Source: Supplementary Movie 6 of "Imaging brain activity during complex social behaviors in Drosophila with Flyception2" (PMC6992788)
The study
The authors image the brains of freely walking adult male Drosophila through a window in the head. Mirrors follow three reflective beads on the coverslip, and two fluorescence colours are recorded together.

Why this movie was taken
It is a control for the ratio method. A virgin male with a female carries P1a-Gal4 driving CD8-GFP (green, in place of a calcium sensor) and myr-tdTomato (red) in P1 neurons; neither reports calcium. Left to right: arena view (blue dot, male; red dot, probably female, as in a sister movie); close-up of the male's head with the beads as bright spots; tdTomato; GFP; tdTomato with the GFP/tdTomato ratio in rainbow pseudocolour over the masked labelled neurons. Head views are computationally rotated and centred so the fly faces down, hence the tilted black borders. A slashed-o, if present, marks frames excluded for image quality. Arena 44 × 40 mm. Fluorescence was recorded at 50 Hz; playback speed is not known.

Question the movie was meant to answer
How does the GFP/tdTomato ratio behave over time as the male moves and interacts with a female?

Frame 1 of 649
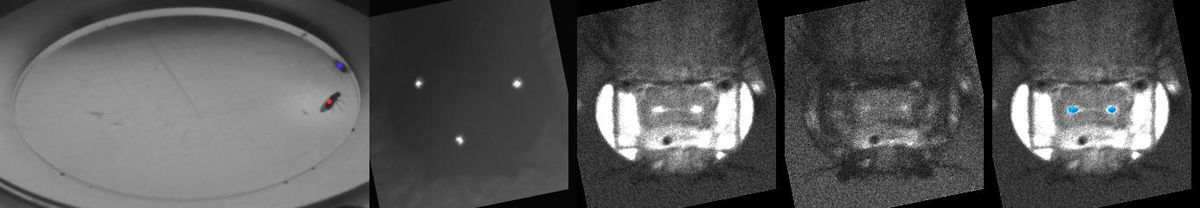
P1 neurons are male-specific cells, a cluster in each half of the brain, that pool pheromone, taste and visual evidence of a potential mate and, when active, promote and sustain courtship. Here the male's P1 cells carry two membrane-anchored proteins, CD8-GFP and myr-tdTomato, neither of which senses calcium. Even if the female excites these neurons, their firing should leave the GFP/tdTomato ratio unchanged. Head movement, focus shifts and uneven illumination should dim or brighten both proteins together and largely cancel, so any ratio change linked to walking or courtship would expose an artefact that could pass for neural activity.

At the start, male and female are close together near the arena wall, roughly a body length or two apart, but one frame cannot show whether he is courting. Through the head window, tdTomato marks two compact patches, one per hemisphere, joined by a faint strand across the midline. These are probably dense P1 neurites in the lateral protocerebrum and their commissure. GFP is much fainter, barely above the surrounding tissue, so its noise will weigh on the ratio. Both patches start with similar ratios near the cool, presumably low, end of the scale. The intense eyes and head margins lie outside the ratio mask and are probably mostly autofluorescence.

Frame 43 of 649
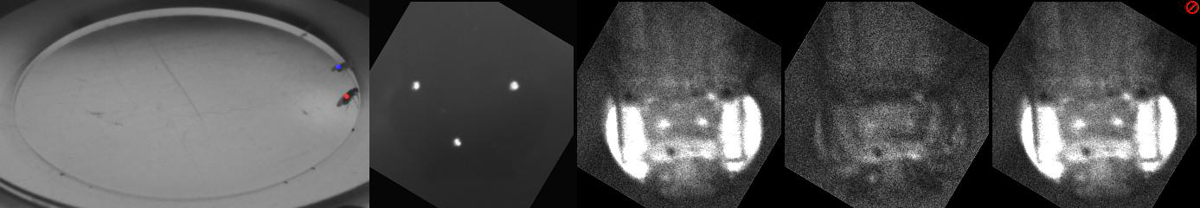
P1 neurons hold a low, nearly flat GFP/tdTomato ratio while the male stays almost still along the wall, facing away from the female, and she walks up to the wall near him. Both hemispheres remain at the cool end of the scale, with only slight shade changes that the weak GFP signal could explain. That is what two calcium-insensitive proteins should give, although it cannot tell us whether the P1 cells are firing.

Once she has slowed, the male swings his body round by roughly 120 to 130 degrees with little displacement, bringing his head much of the way toward her. Such a large turn toward a nearby fly fits orientation, an early step of courtship, but turning alone does not establish that. During the turn the labelled neurites persist in tdTomato, while their commissure fades and GFP sinks into the background, probably from blur and defocus. Most of these frames are excluded, so the missing ratio is not a drop in P1 signal; the few usable frames midway through the turn read at the same low level as before.

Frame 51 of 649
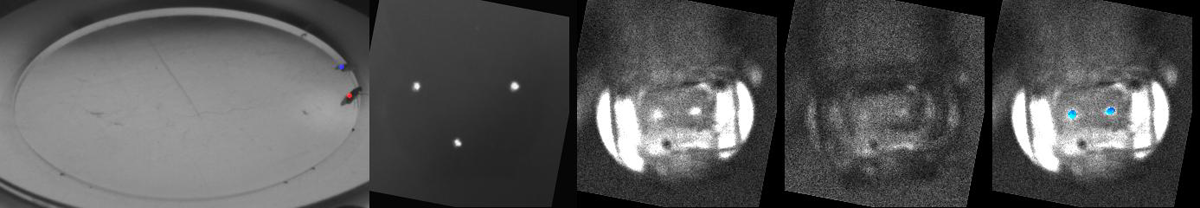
P1 neurons return to the record with the GFP/tdTomato ratio still at the cool end in both hemispheres, close to where it was before the excluded stretch. The male is still rotating on the spot in the same direction, by about another 20 degrees, which brings his head nearer to the nearly stationary female. A faint spot flanks one side of his head and then the other, probably his legs as he steps round. The turn has therefore been sampled before, within and after its excluded frames, although its fastest part gives no ratio.

The useful evidence is that the ratio stays low while tdTomato varies. The commissure sharpens and fades again, and by the end one hemisphere's neurites look brighter than the other's, probably because the head tilts or shifts in focus, yet the ratios stay close. One patch is briefly split between lower and higher values, more likely from noise or slight misalignment of the two channels than from P1 biology. Whether this turn is courtship remains unclear.

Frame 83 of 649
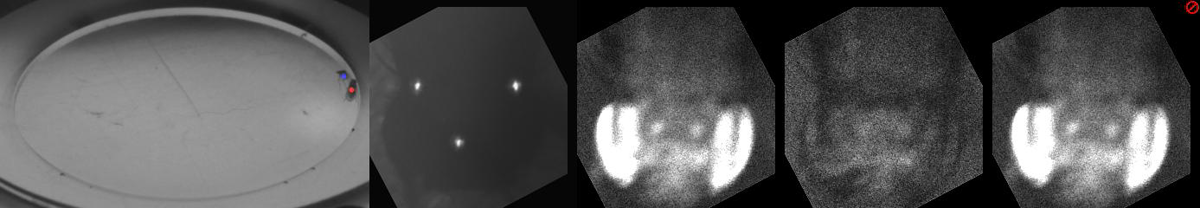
The male completes his turn, rotating almost another 50 degrees until he faces the female, then walks toward her along the wall while she stays in place and swings her body parallel to it. The two meet head to head, close enough for contact although touch cannot be resolved. A reversal of heading of roughly 200 degrees in all, followed by an approach, is good evidence that he has oriented toward her, but no wing extension is resolved. Late on she steps forward along the wall past his head, and he begins to turn back and step aside.

The P1 GFP/tdTomato ratio stays low but is not perfectly flat: one hemisphere briefly reads higher during his approach, and the same hemisphere then settles slightly below its partner once the flies meet. Neither protein senses calcium, so this is a measure of the method's noise rather than P1 activity. The commissure is sharpest in tdTomato during the lower spell, so focus may affect the two channels unequally, with weak GFP adding noise.

Short exclusions fall during the turn and as he arrives, but the head-to-head spell that follows is usable and shows no rise. At the end his head and neurites blur together, probably from motion or defocus, and those frames are lost.

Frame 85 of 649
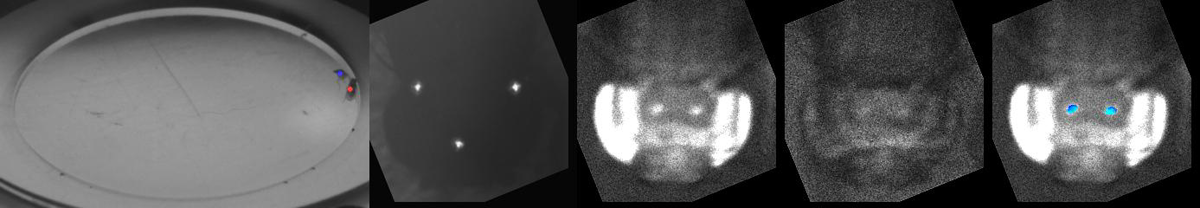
P1 neurons return to the record at once, with the GFP/tdTomato ratio still low in both hemispheres while the female remains close to the male. He steps slightly away from the wall beside her with almost no further turn, and the neurites sharpen from diffuse smudges into two compact patches in tdTomato, so the loss of image just before probably came from his movement rather than from the P1 cells.

Each patch now reads lower toward the back of the head and slightly higher toward the front. Because the gradient runs the same way in both hemispheres, and neither protein senses calcium, it is probably a small misalignment of the two channels or uneven background under the weak GFP, not a difference between P1 branches. Averaging over each patch should remove much of a misalignment error. Two frames of stepping beside her do not show whether he is courting.

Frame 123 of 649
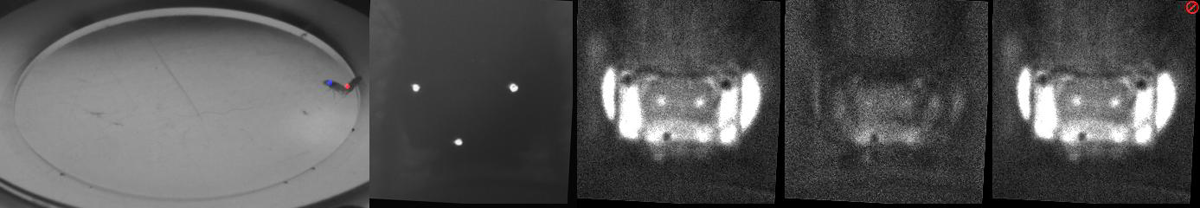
The male works round the female from her front half to her rear, stepping away from the wall while she pivots her head onto it, and changes heading by only about 20 degrees. By the end his head is at the tip of her abdomen, with the two bodies forming a wide V. Moving to the rear while keeping his head on her fits courtship: around immobilised females, males orient mostly near the front half and tap near the rear half [PMC13042310]. Here wing extension and tapping cannot be resolved. For the control, the close encounter is sampled in nearly every frame.

The P1 ratio stays low and shifts a little in both hemispheres: lowest when the neurites and commissure first sharpen, higher when they soften, then in between. Bead shadows on the head sharpen and blur at the same times, so focus probably contributes, although a later sharp view is not as low. The lower-behind, higher-in-front gradient often recurs, favouring a systematic channel or background bias over a difference between P1 branches.

At the end tdTomato in the neurites dims, the commissure disappears and the eyes look unequal, probably from a head tilt or shift; this frame is excluded.

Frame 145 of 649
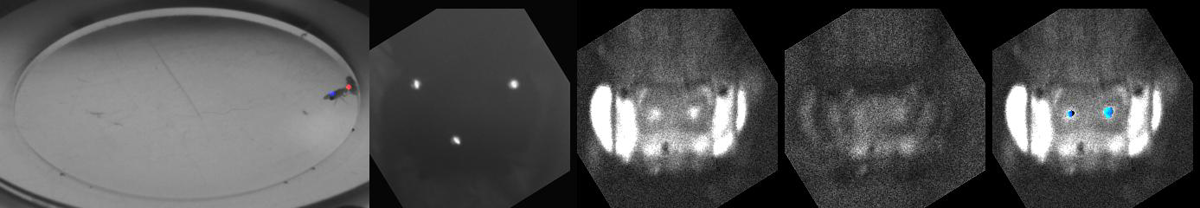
The male swings round behind the female, first stepping outward and then slightly back toward her, so that his head stays at the tip of her abdomen as she pivots beside the wall. His heading changes by roughly 60 degrees overall, about half of it at the start. Holding the rear position while she moves fits courtship, but no wing extension is resolved.

During the fast turn, tdTomato in the P1 neurites smears almost into the background and the frames are excluded, probably for motion and defocus. Once the neurites sharpen, the GFP/tdTomato ratio is again low, so the turn leaves no lasting offset.

The hemispheres agree less well than at any time so far: they match in one of the sharpest views, but one reads about a quarter lower than the other in most of the rest. The unequal eyes suggest head tilt contributes. In the lower-reading hemisphere, the low edge now often lies toward the midline rather than the back. A gradient that shifts as the head turns favours a camera-fixed channel misalignment, though GFP noise could also contribute.

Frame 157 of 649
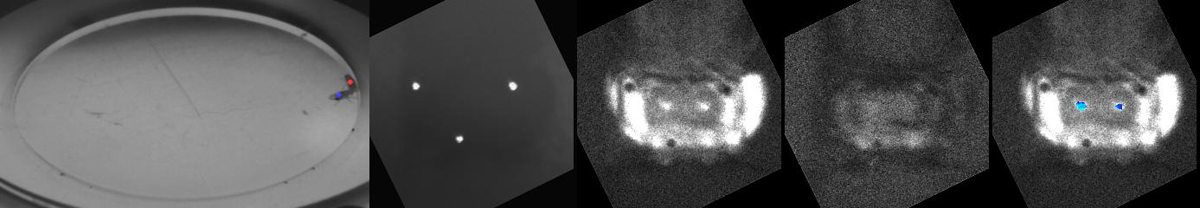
P1 neurons again hold a low GFP/tdTomato ratio as the male stays within about a body length of the nearly stationary female, shuffling toward the wall with turns of only 10 to 15 degrees, first one way and then back. Keeping close and re-aiming toward her remains compatible with courtship, though no wing extension is resolved.

The informative change is a swap between hemispheres. One starts lower, the two match as he turns slightly, the same one dips again, and by the end the opposite hemisphere is the lower. Meanwhile the eye that looked larger shrinks and dims as the other brightens, probably because the head rolls. The swap only loosely follows this roll, lagging the eyes, so weak GFP probably adds noise. A fixed difference in expression between hemispheres would not reverse like this.

At the end GFP fades across the whole head and tdTomato in the neurites also dims, which suggests a change in optics rather than in P1 cells. Averaging both hemispheres should cancel part of such a swap.

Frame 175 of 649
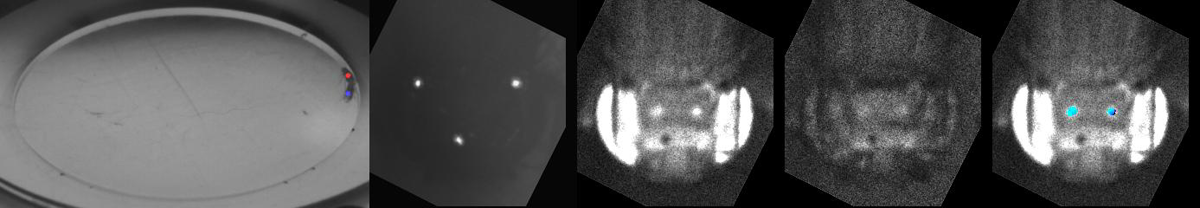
P1 neurons keep a low GFP/tdTomato ratio while the male pivots roughly 50 degrees beside the female. About half the turn comes abruptly at the start, and that frame is excluded as the neurites smear. He then turns slowly in the same direction, ending almost in line with her along the wall as she edges forward. Staying close and re-aiming fits courtship orientation, but no wing extension is resolved.

The hemisphere that read higher before the turn nearly matches its partner, briefly becomes the lower one, matches again and ends higher. Both eyes stay similarly exposed during these reversals, which weakens my earlier suggestion that head roll drives the swap. The hemispheres agree best when bead shadows are sharp and diverge when these blur, favouring defocus acting on weak GFP. By the end the rear shadows have almost vanished, the eyes look longer and tissue ahead of the head brightens, so the head has probably pitched. P1 calcium cannot explain any of these changes.

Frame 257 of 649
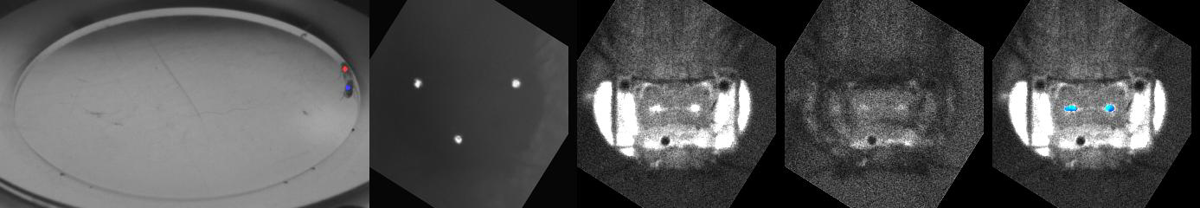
The male settles beside the female and hardly turns after a small early change of heading. She stays within about a body length, swings away from the wall partway through and returns by the end. He does not visibly follow or extend a wing, so this looks more like a pause than active pursuit, though subtle courtship cannot be excluded.

His stillness gives the control its steadiest stretch so far. The eyes shorten and the bead shadows sharpen, as expected if the earlier pitch has reversed, and tdTomato resolves compact P1 neurites and their commissure throughout. The GFP/tdTomato ratio stays low and the hemispheres agree closely, with only small, inconsistent shade changes as the female moves. This supports defocus as a major source of the earlier mismatches, while the remaining flicker is probably noise from the weak GFP. Her changing position produces no clear ratio signal, but whether it excites P1 neurons remains invisible here.

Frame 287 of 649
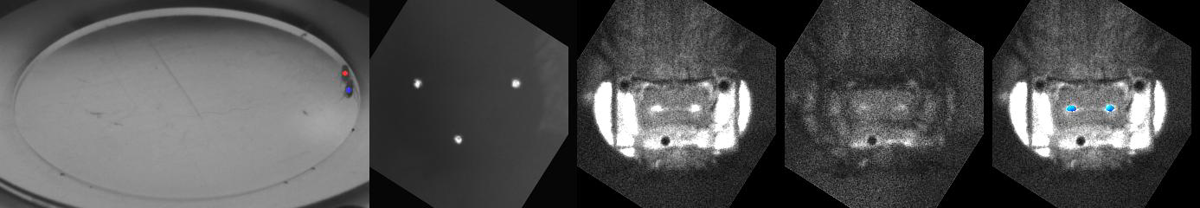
P1 neurons hold their low GFP/tdTomato ratio through a continued pause, extending the steadiest stretch of the control. The male keeps his heading with almost no displacement, while the female edges slightly closer early on, stays near enough that contact cannot be ruled out, and draws back a little by the end. He neither visibly turns toward her nor extends a wing, so these frames show proximity without clear pursuit.

tdTomato keeps both sets of neurites and their commissure distinct, and the hemispheres agree closely, with only small shade changes that weak GFP noise can explain. Her brief approach therefore brings no clear ratio signal, as expected from calcium-insensitive proteins whatever the P1 cells are doing.

At the end the GFP-channel background darkens in front of and beside the head on one side, perhaps because lighting or surroundings changed. The neurite ratio does not follow, so this local background change has little effect on the P1 measurement.

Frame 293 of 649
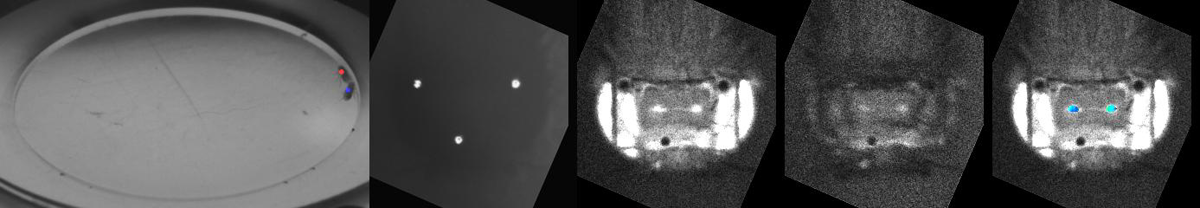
The male ends his pause with a small turn of roughly 10 degrees beside the female, who swings a little away from the wall while staying within about a body length. He may be re-aiming toward her, but no chase or wing extension is resolved. As the turn begins, the P1 neurites smear and their commissure fades in tdTomato, so that stretch is excluded, probably for motion and defocus.

Once the neurites sharpen, both hemispheres again read low and match closely. One hemisphere then rises modestly above the other and stays higher at the end, although the neurites, commissure and bead shadows remain sharp. That weakens my suggestion that defocus drives most such mismatches. The eye on the higher-reading side has widened, so slight head roll may contribute. After the turn, values tend to fall in the same direction across the head in both hemispheres, favouring channel misalignment, with weak GFP adding noise. P1 calcium cannot produce this difference, so a modest one-sided rise in a calcium-sensor experiment would need caution.

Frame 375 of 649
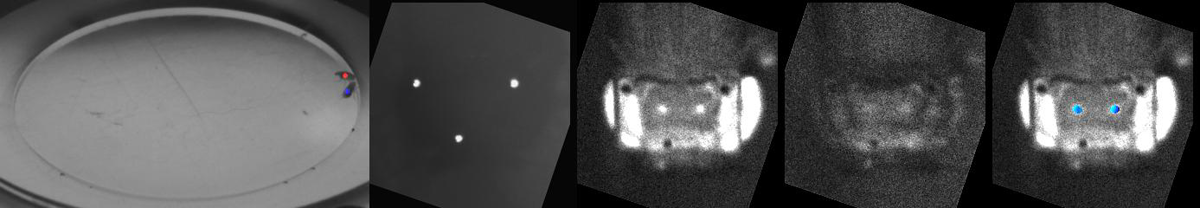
The male first holds still as the female swings away from the wall, then makes three large turns on the spot: about 60 degrees away from her toward the wall, about 110 degrees back so that he faces her, and about 50 degrees that bring him near his original heading. She stays within about a body length throughout and is almost touching him at the end. Turning away and then re-aiming at such close range is compatible with courtship, but no wing extension is resolved.

Before the turns, the hemisphere that had risen keeps reading modestly higher through the whole still spell, although tdTomato and the commissure stay sharp. The one-sided offset is therefore not a brief flicker, and P1 calcium cannot explain it. During the fastest turns the head tilts one way and then the other relative to its bead alignment and the neurites smear, probably because rotation outran the correction; these frames are excluded.

Afterward the hemispheres average the same again, mainly because the one that was higher has fallen, and that one swings briefly low and high during the last turn. The offset disappears along with a change of head posture and focus, so optics or background are likelier causes than P1 biology.

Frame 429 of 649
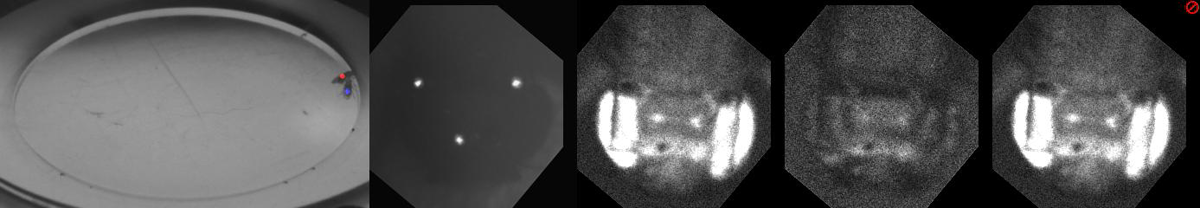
The male keeps making abrupt turns on the spot while the female stays nearly touching him, with short steadier spells between. Re-aiming at this range remains compatible with courtship, but no wing extension is resolved.

Partway through, a thin, semi-transparent structure crosses one eye and extends ahead of the head, dimming that eye and hiding one bead. It is probably a leg or wing, perhaps the female's, though his own foreleg during grooming is also possible. The P1 neurites stay compact in tdTomato here, so this exclusion probably reflects the lost bead rather than blur. The exclusions on either side, with smeared neurites and no visible commissure, fit motion and defocus.

When the ratio returns, both hemispheres are still low. One reads modestly higher, then falls back toward its partner while values decrease in the same direction across both patches. That shared gradient again favours channel misalignment plus weak-GFP noise. Close contact has left no lasting offset, but the fastest turns remain untested, and another begins at the end.

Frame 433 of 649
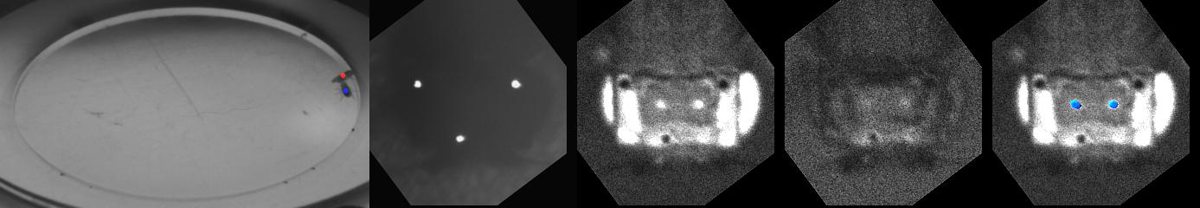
The male finishes his turn with a last rotation of roughly 20 degrees and almost no displacement, while the female holds her place and his head overlaps her in the oblique arena view. This re-aiming still fits courtship orientation, but no wing extension is resolved.

His head, tilted relative to its bead alignment during the excluded frame, comes level as the turn slows, and the P1 neurites round up into two compact patches in tdTomato. The GFP/tdTomato ratio returns low and matched in both hemispheres, so another fast turn at close range leaves no lasting offset. Both hemispheres then dip together by the end. The dip comes as GFP in the neurites sinks toward its background while tdTomato stays distinct, and as one eye narrows and the other widens, probably from head roll. Neither protein senses calcium, so this shared dip probably reflects weak GFP and optics, and is little larger than the usual flicker.

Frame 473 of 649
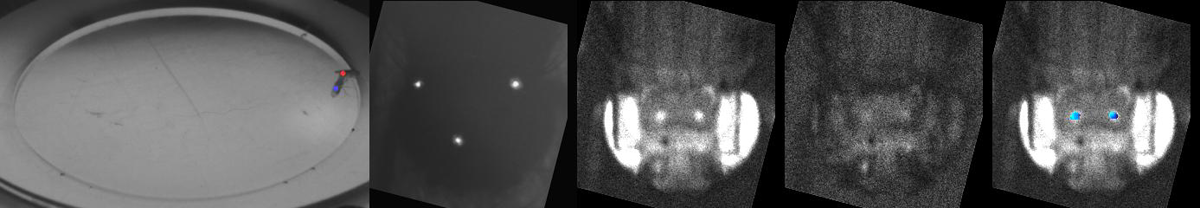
The male works partway round the female, who holds her place against the wall, with his head overlapping her abdomen in the oblique arena view, close enough for contact although touch cannot be resolved. He turns about 25 degrees one way and partly back, then pivots abruptly by roughly 30 degrees and nearly holds the new heading. Circling with his head at her abdomen fits courtship, but no wing extension is resolved.

The P1 neurites stay compact enough to give a ratio in every frame seen, which stays in the low range. Both hemispheres first rise slightly together, then one falls below its partner through the pivot. They match again when the commissure and bead shadows sharpen, and the order reverses as the shadows blur. This supports defocus as one cause of mismatch. However, the sharp view is not the lowest, so focus does not set the ratio level predictably.

At the end the eyes extend forward and tissue ahead of the head brightens, probably from head pitch. P1 calcium cannot cause these reversals.

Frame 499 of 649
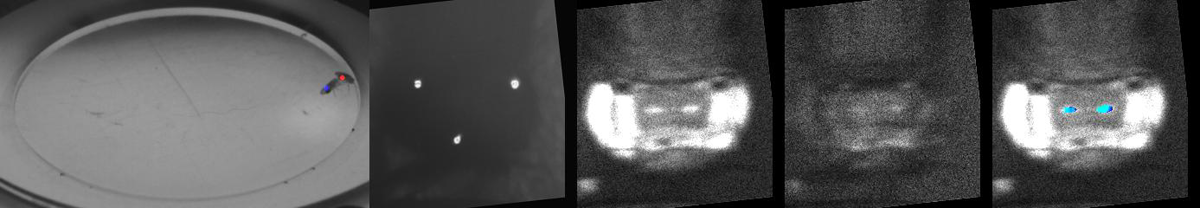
The male resumes circling the female, sidestepping away from the wall as she swings her body round within about a body length, so that his head stays at her abdomen. He turns slowly, by roughly 15 to 20 degrees overall, and these shifts fit courtship orientation and following, though no wing extension is resolved.

Two brief exclusions come early. One bead almost vanishes in each, while the P1 neurites stay compact in tdTomato, so lost tracking is likelier than blur. One eye widens as the other narrows, and head roll may have dimmed or hidden that bead. Afterward the eyes shorten and the tissue ahead of the head recedes, suggesting the earlier pitch has reversed.

The GFP/tdTomato ratio stays low throughout. One hemisphere generally reads lower until the end, when it comes level with its partner even though sideways smear stretches the neurites. Motion blur therefore need not bias the ratio. Values fall in the same direction across both patches, again favouring channel misalignment over P1 biology.

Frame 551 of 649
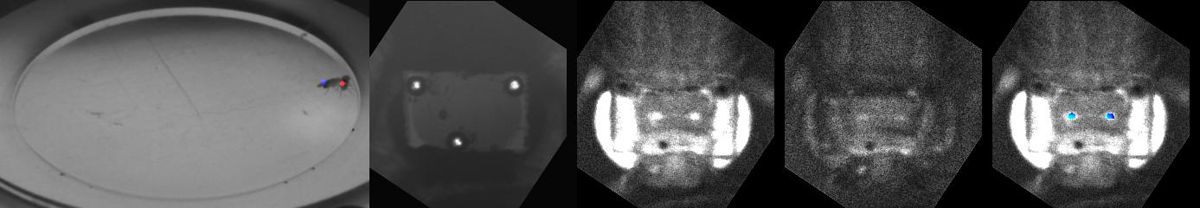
The male pivots roughly 55 degrees beside the female in several steps, with one quick turn at the start, a larger one midway and then near stillness, and with little displacement. She swings away from the wall to face along it while he keeps his head against her, so the two end nearly at right angles. Faint spots ahead of and beside his head are probably legs stepping round. Re-aiming like this fits courtship orientation, but no wing extension is resolved.

Unlike the fastest turns, this one leaves the P1 neurites compact in tdTomato, and every frame seen yields a ratio. The GFP/tdTomato ratio stays low. One hemisphere tends to read lower early in the pivot and higher for most of the time at the new heading, before the order becomes irregular again. Head direction or posture may therefore bias the two sides differently, but a large rotation need not disturb the overall ratio when it is slow enough.

At the end the coverslip lights up in the close-up and the eyes extend forward, probably because the head has pitched and the glass reflects the lamp. One hemisphere reads lower then, but within the usual flicker, so there is no sign that the reflection raises the P1 ratio.

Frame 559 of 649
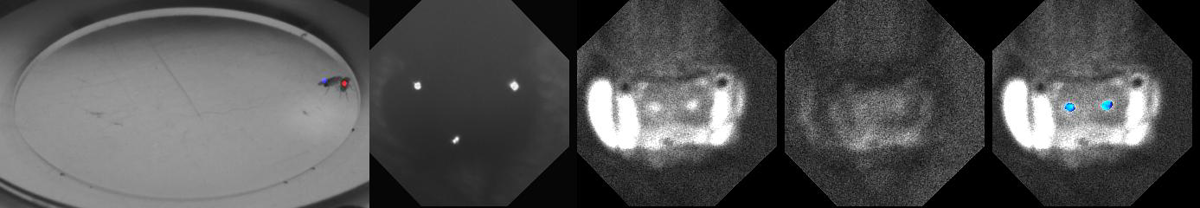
The male's head rolls while he keeps close to the female. The eye on one side narrows step by step until its outer strip is barely visible, as the opposite eye widens. Both eyes also shorten and tissue ahead of the head recedes, so the earlier pitch has probably reversed; the coverslip glare is gone almost at once. He turns only 10 to 15 degrees, mostly early, and the female shifts slightly within about a body length. This could be re-aiming toward her, but no wing extension is resolved.

Every frame seen yields a low GFP/tdTomato ratio, even at the end, when the P1 neurites soften in tdTomato and GFP sinks into its background. The hemisphere beside the narrowing eye goes from reading slightly lower to slightly higher. At an earlier turn the higher side lay beside the widening eye, so roll does not set the order consistently. That hemisphere's low edge stays on its eye-facing side without a reliable counterpart across the midline, so channel misalignment alone is not enough; uneven background, perhaps from the bright eye, may add to it.

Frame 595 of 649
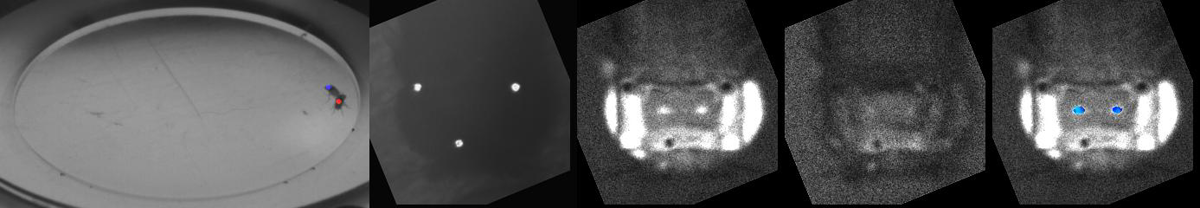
The male turns with the female as she works along the wall, the clearest sign in a while that he is tracking her. He first swings about 25 degrees, drifts partway back while they lie nearly in line, then reverses and turns roughly 50 to 60 degrees as she moves on, edging after her and staying almost in contact. This fits courtship orientation and following, though no wing extension is resolved.

P1 neurons yield a low GFP/tdTomato ratio in every frame seen. One hemisphere reads lower through the first turn and pause, the two match during the larger turn, and the order slightly reverses at the end. The higher hemisphere lies beside the eye that repeatedly narrows, but the difference is already present when both eyes look similar, so roll is not the whole cause. The mismatch persists when bead shadows are sharp, so defocus is not either. The shift shows no lasting link to her movement, as calcium-insensitive proteins should.

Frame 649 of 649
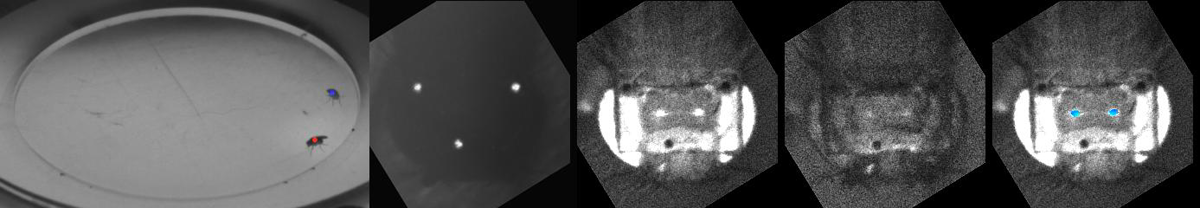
The female walks away along the wall, opening the gap from about one body length to three or four, while the male edges toward her briefly and then stays put, still facing the way she left. He turns only about 10 degrees and extends no visible wing, so the tracking in the last note did not become sustained pursuit. Whether P1 activity falls as she leaves cannot be read here.

P1 neurons keep a low GFP/tdTomato ratio throughout her departure. The head roll eases early, and tdTomato then keeps the neurites and commissure distinct. Even so, one hemisphere reads modestly higher in most frames, until its partner rises to match it at the end. Averaged over both, the ratio here is about 15 percent below its level during the long pause, mostly because of the lower hemisphere. Calcium cannot cause this decline, which probably reflects weak GFP and optics even though the view is sharp.

Over the whole movie, the ratio stays low across approach, contact range, turning and separation, with only small slow drifts. The control therefore supports attributing large, sustained ratio changes with a calcium sensor to calcium, but not small shifts, one-sided or shared. The excluded fast turns remain untested.

